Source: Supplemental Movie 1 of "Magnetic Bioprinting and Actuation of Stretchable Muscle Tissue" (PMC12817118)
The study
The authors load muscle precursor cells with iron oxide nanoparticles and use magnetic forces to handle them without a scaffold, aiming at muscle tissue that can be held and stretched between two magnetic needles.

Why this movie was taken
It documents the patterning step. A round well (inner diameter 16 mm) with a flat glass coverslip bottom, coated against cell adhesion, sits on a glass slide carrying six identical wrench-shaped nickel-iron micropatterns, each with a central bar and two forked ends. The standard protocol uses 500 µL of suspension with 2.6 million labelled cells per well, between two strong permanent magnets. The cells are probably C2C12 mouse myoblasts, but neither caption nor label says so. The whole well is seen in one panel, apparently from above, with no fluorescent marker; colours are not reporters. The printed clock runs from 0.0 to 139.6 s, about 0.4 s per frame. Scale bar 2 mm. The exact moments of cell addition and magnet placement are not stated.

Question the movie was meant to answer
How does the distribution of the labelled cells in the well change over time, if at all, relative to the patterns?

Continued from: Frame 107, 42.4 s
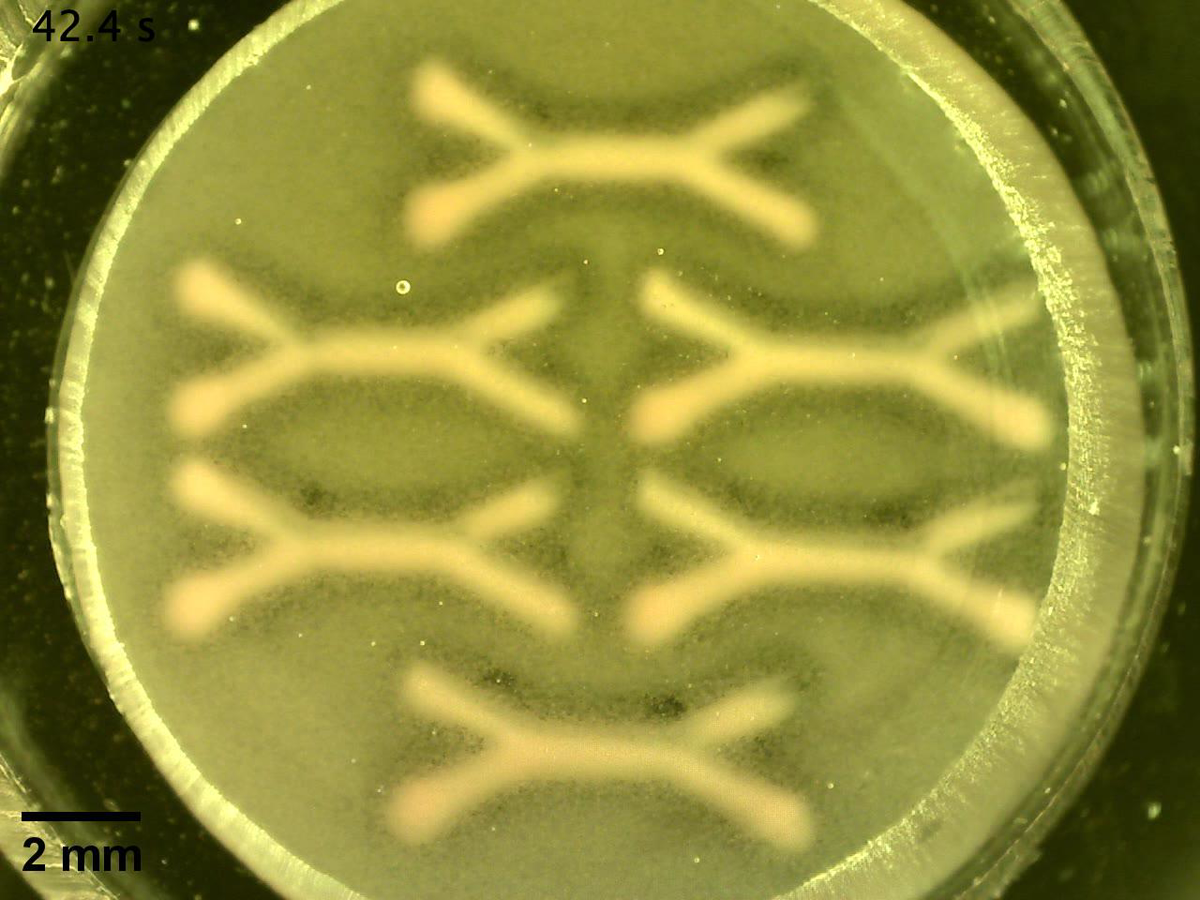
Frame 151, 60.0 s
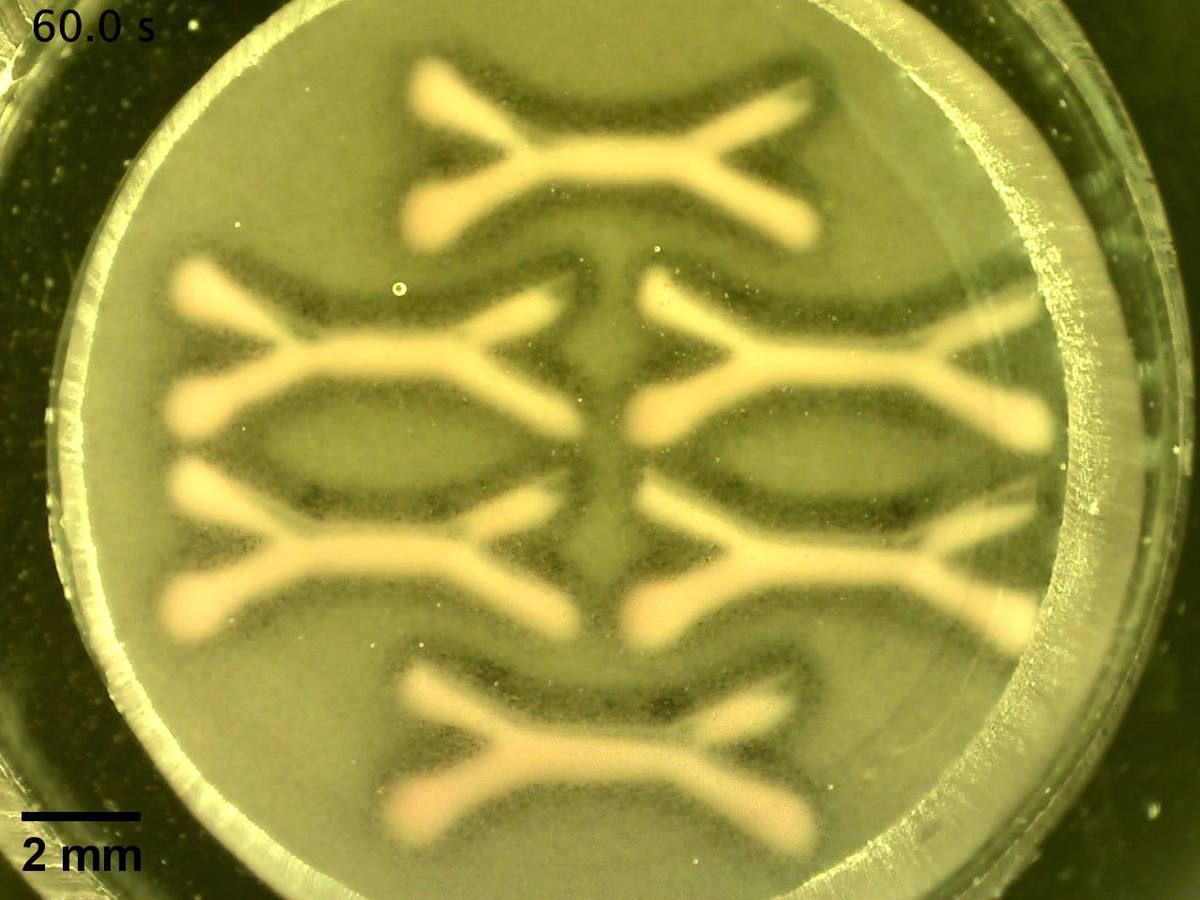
Capture is now emptying the zone each wrench already commands more than it is enlarging that zone. Over these 17.6 s, the halos darken from about 84% to 70% of the islands' brightness and join into continuous bands around the bars and fork tips, while their outer edges move little, less than 0.2 mm. The footprint therefore seems set, as expected if the pull weakens steeply with distance, and cells are probably now arriving from higher in the fluid above it. The whole picture brightens slightly, but the halos darken against the islands, so exposure cannot explain the change.

The captured cells appear to pile up further: fork ends broaden slightly and bars look more solid, though thinner suspension above them may contribute. Fine streaks sharpen at several slimmer arm tips, perhaps metal edges that the cell layer does not fully cover.

The dark patches by the lower wrenches stay darker than the bands around them, although both darken and the patches shift slightly. Uneven clearance therefore lasts much longer than any single swirl left by the pipette. A floating ring, probably a bubble, drifts about 5 µm/s, suggesting weak flow, at least near the surface. Cells in the lens-shaped islands and near the wall remain largely uncollected.

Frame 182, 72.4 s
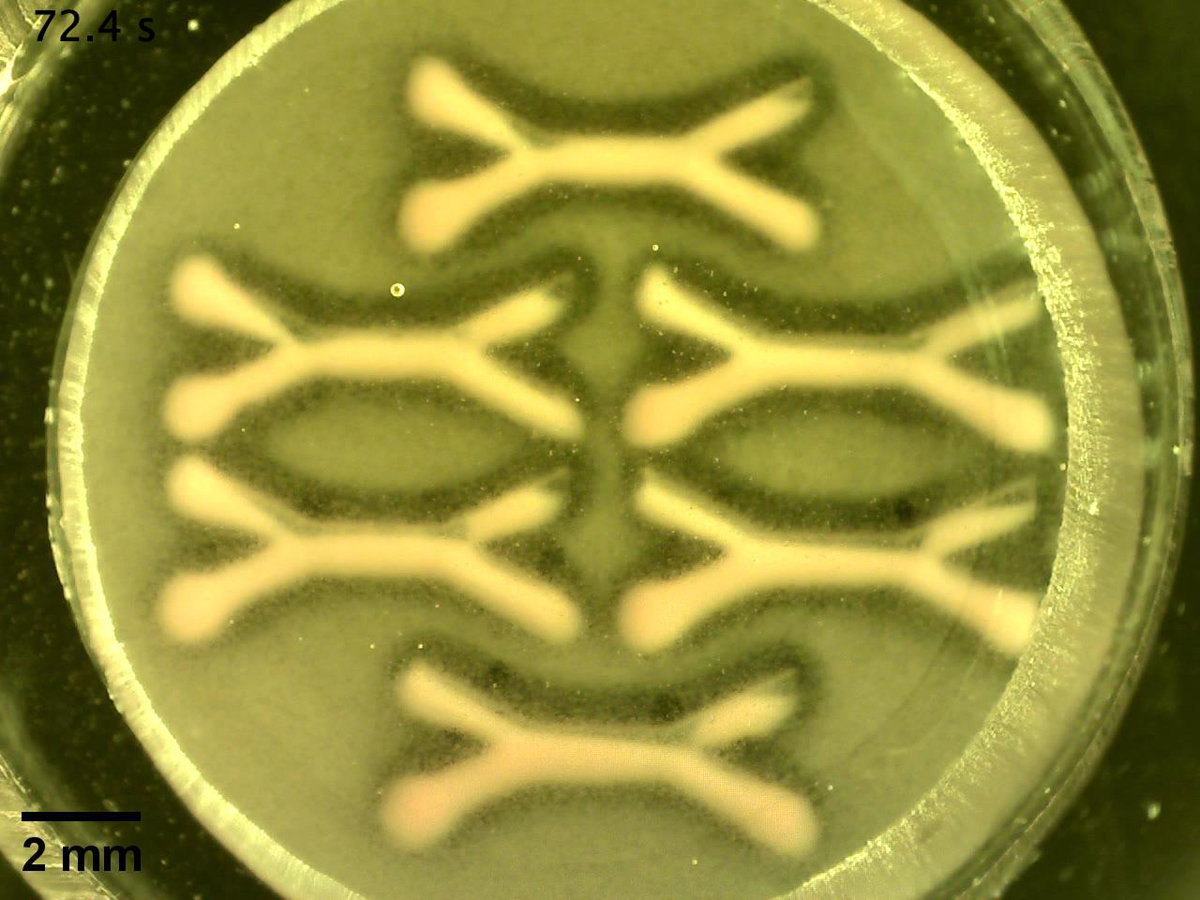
Capture continues by thinning out the cells left near each wrench, while its reach barely grows. Over these 12.4 s the halos become smoother and less grainy and darken from about 70% to 60% of the islands' brightness, yet the lens-shaped islands keep almost the same outlines. Their edges move probably less than 0.1 mm, so net inward drift there is slow, as expected where the gradient is weak or opposing pulls partly cancel.

The small dark patches beside the bottom wrench, and one near a fork of the wrench above it, nearly keep their positions, and the one near the fork stands out more by the end. Loose magnetic clumps this close to the metal should have been pulled in, so nearly emptied spots remain the likelier reading.

The fork ends look only marginally fuller. Fine lines beyond the slimmer arm tips persist and sharpen slightly, which supports incomplete cell cover there, though clearer fluid overhead would also reveal them.

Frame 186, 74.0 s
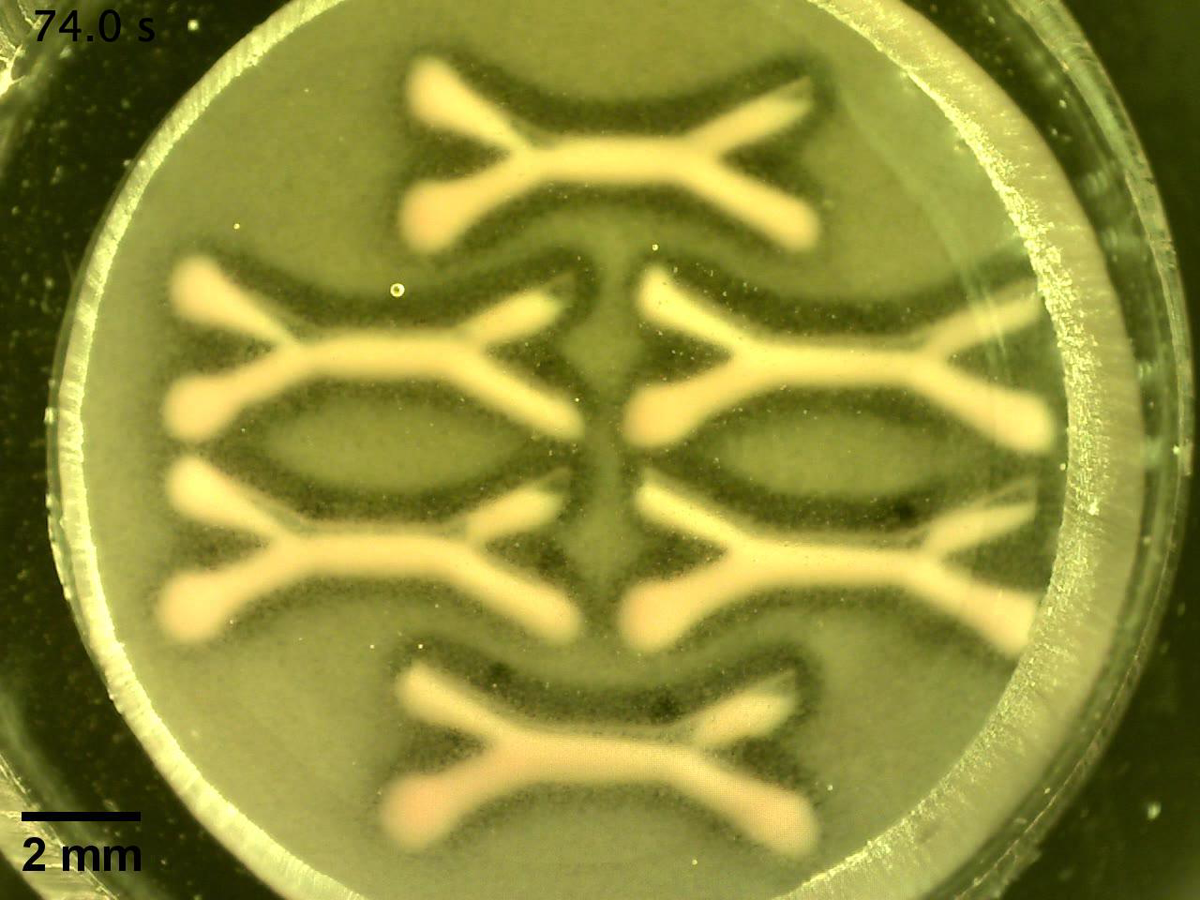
The labelled cells do not visibly redistribute over these 1.6 s. The halos, the lens-shaped islands between the stacked wrenches and the dark patches beside the lower wrenches all keep their outlines. At the front speed estimated earlier, about 10 µm/s or less, the halo edge would advance by less than one pixel, so slow capture may continue unseen. The brief dimming and recovery affect cloud, wrenches and wall together, so they do not report cells leaving or landing.

The gathered cells also hold their shape along the bars and fork ends, with no visible shedding or sliding. On a coating meant to block attachment, magnetic force is probably what holds them there, together with their weight. Cadherin-based cohesion in other myoblast cultures generally takes minutes to hours to strengthen, so this is probably still a magnetically held cell pile rather than a tissue.

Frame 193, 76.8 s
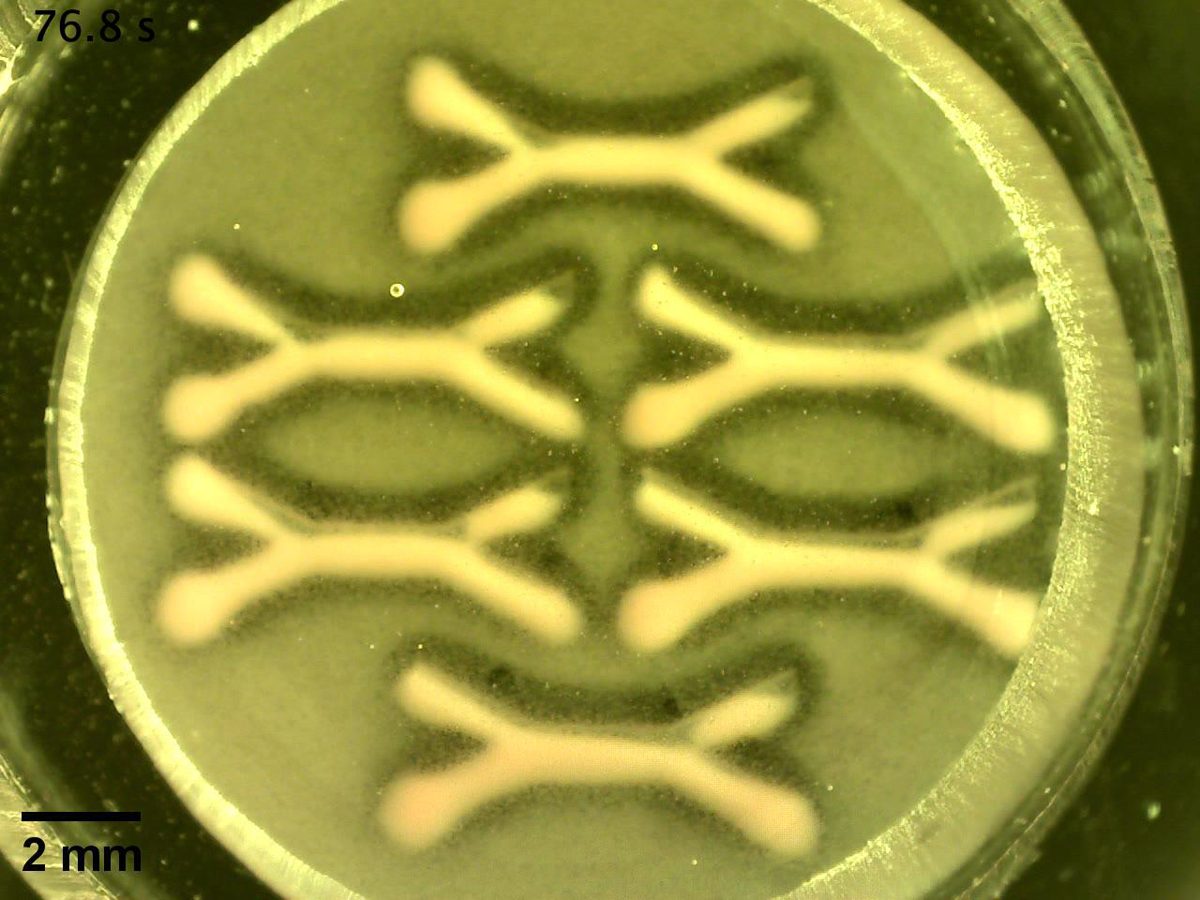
The labelled cells show no resolvable redistribution over these 2.8 s. The halos, the lens-shaped islands and the piles on the bars and fork ends keep their outlines, and the dark patches by the lower wrenches persist. At the slow front speed estimated earlier, the cloud's edge would retreat about one pixel at most, so capture may continue unseen. The slight shared shift in tone is probably a camera adjustment.

The persistent cloud away from the metal need not consist only of suspended cells. At several micrometres per second, unlabelled cells would have sunk perhaps 0.2-0.5 mm since the well filled, a modest fraction of the probable 2.5 mm depth. Some cells that started near the bottom have therefore probably landed between the patterns. The coating should keep them from gripping the glass, so they might still slide toward a wrench, but a view from above cannot separate them from cells still afloat.

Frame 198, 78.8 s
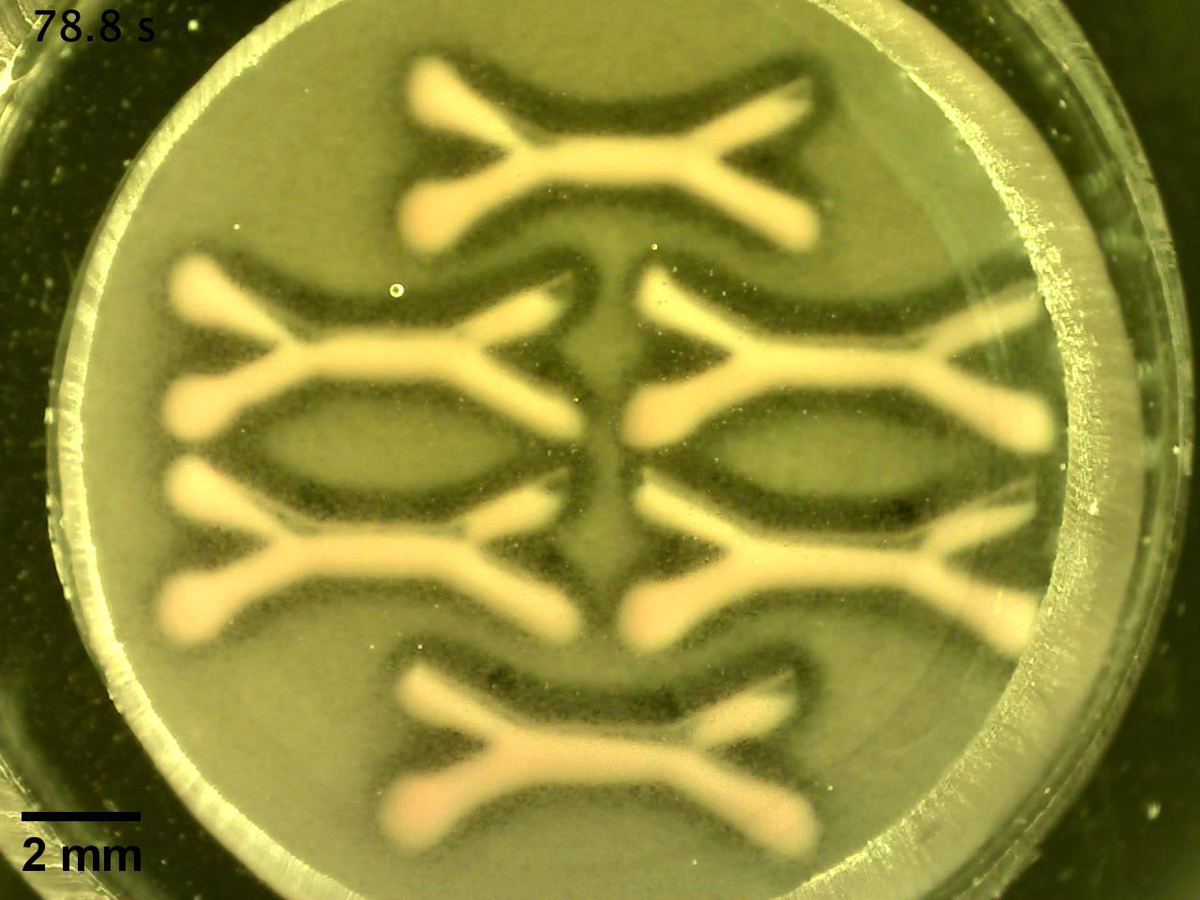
The labelled cells show no resolvable redistribution over these 2 s. The halos, the lens-shaped islands and the cell piles keep their outlines, and the dark patches by the lower wrenches stay in place. At about 10 µm/s or less, the cloud's edge would retreat by one pixel at most, so slow capture may continue unseen. The brief brightening and dimming is shared by cells, cloud and well wall, so it does not report cells landing or leaving.

The standing pattern does show a lopsided depletion, and all six wrenches share it: the drained band is darker and broader, roughly 0.65-0.8 mm, on the side of the bar that carries the slimmer arm, against about 0.5-0.6 mm on the other side. If the applied field is tilted, cells could be drawn unequally from the two sides, leaving one cleared further and one arm less covered. Oblique lighting through a turbid layer could produce a similar asymmetry, so the cause remains a guess.

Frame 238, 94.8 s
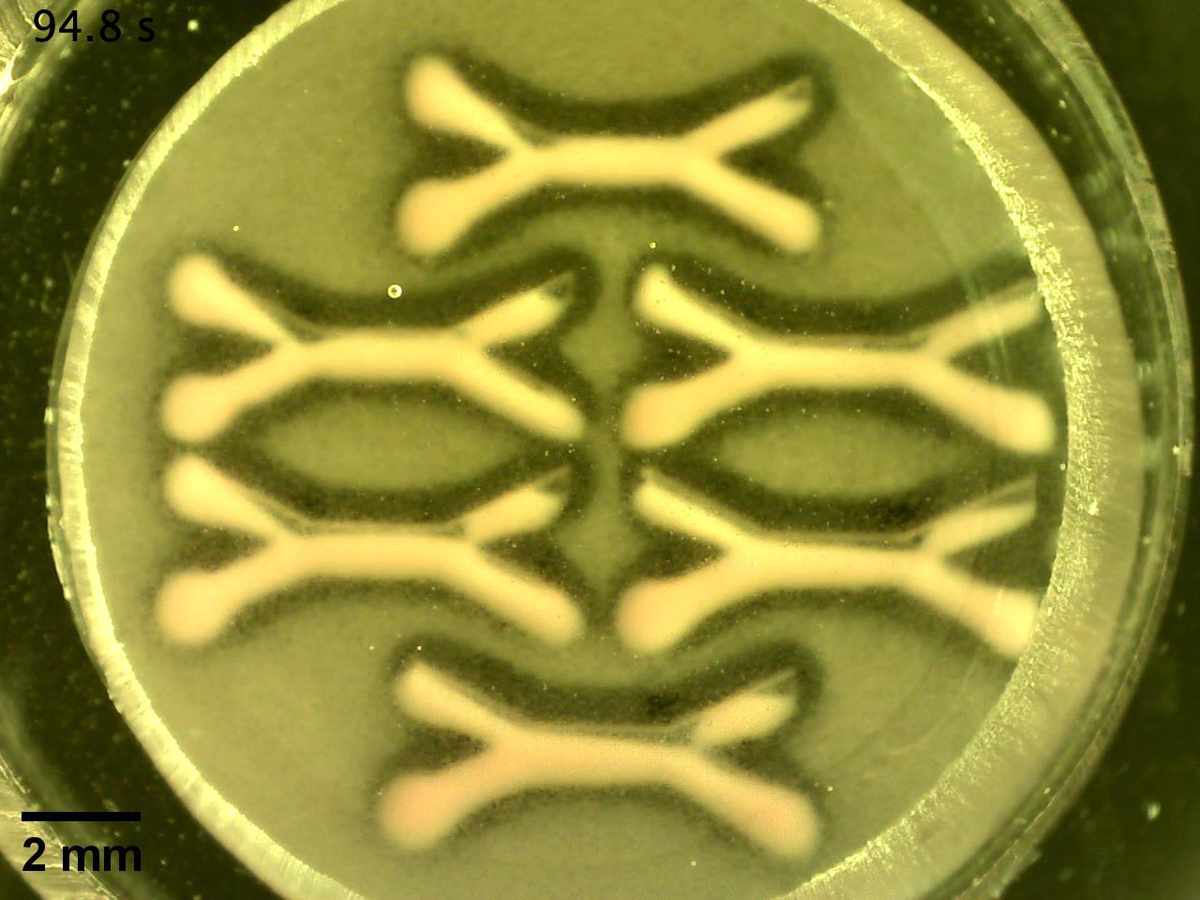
Capture continues as a slow clean-up, with the wrenches still drawing cells from the zones they already command. Over these 16 s the halos lose much of their grain and darken from about 55% to 48% of the islands' brightness, while the outer cloud edge moves by probably less than 0.1 mm. The loss runs all around the wrenches, so cells keep arriving from every side. One dark patch above the bottom wrench fades into the band around it, as expected if the surrounding fluid is catching up with a spot that emptied early; others persist.

Between the facing lower fork ends of the upper pair of middle wrenches, the bridge of suspended cells narrows from its flanks while its core barely dims. That gap is only about 0.6 mm wide, so the lasting core probably reflects opposing sideways pulls that nearly cancel midway, leaving cells to go mainly by being pulled downward or drifting off centre.

A fine line sharpens along one edge of the lower wrenches' bars, probably metal that the cell pile leaves uncovered. This modestly supports lopsided capture, though clearer fluid would also reveal it.

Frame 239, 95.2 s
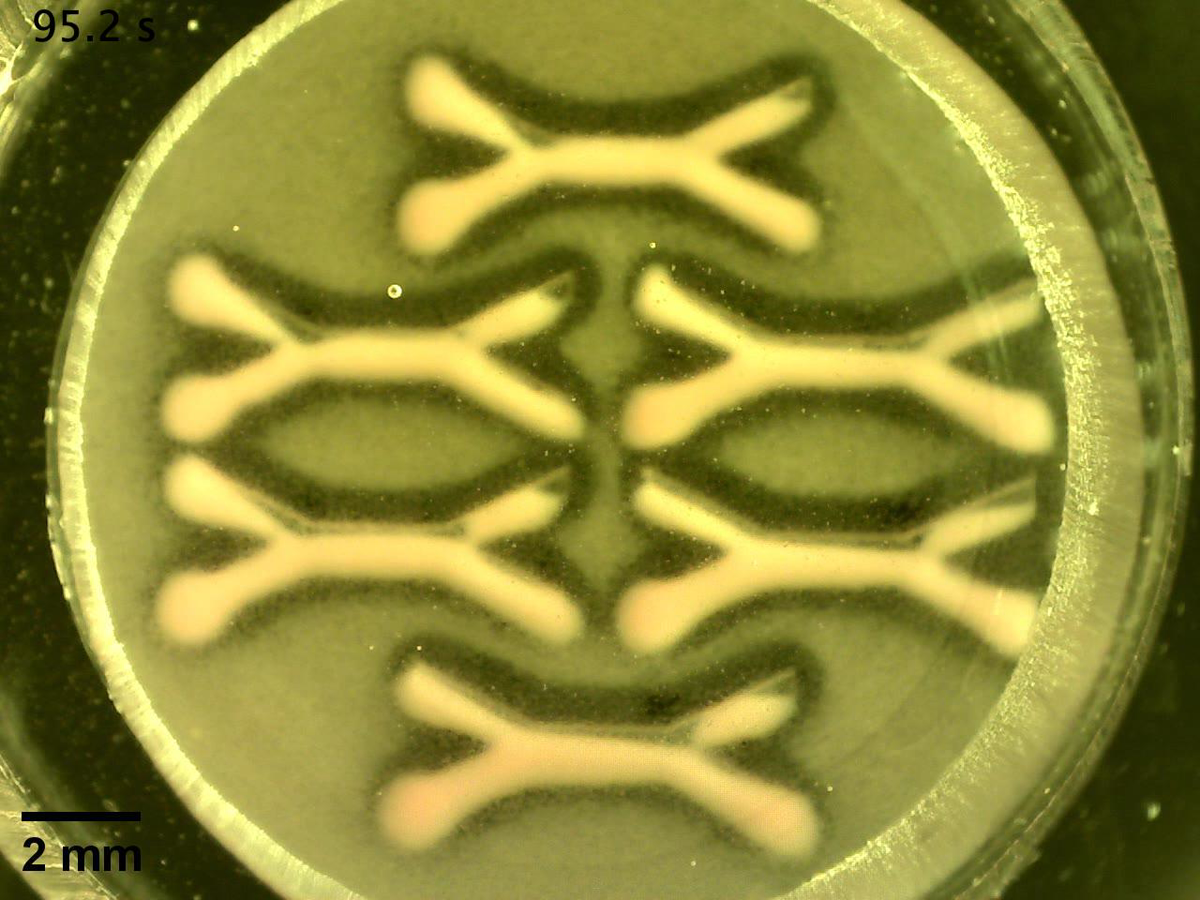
The labelled cells show no resolvable redistribution over these 0.4 s. The halos, the lens-shaped islands and the thinned bridge between the middle wrenches keep their outlines, and the remaining dark patches stay in place. At about 10 µm/s or less, the cloud's edge would move only about 4 µm, well under a pixel, so slow capture may continue unseen. The slight dimming is shared by cells, cloud and well wall, so it does not report cells leaving.

The standing pattern does show where the cell pile sits on the metal. On the lower wrench nearest the wall, a dark strip separates the pile from the fine line along one side of the bar, roughly 0.1 mm wide there and wider at the slimmer arm's tip. The line follows the shape of the bare wrench's edge seen before the cells were added, so it is probably that edge, with the cells held off-centre, perhaps by a tilted field. An oblique view of a raised pile could look similar.

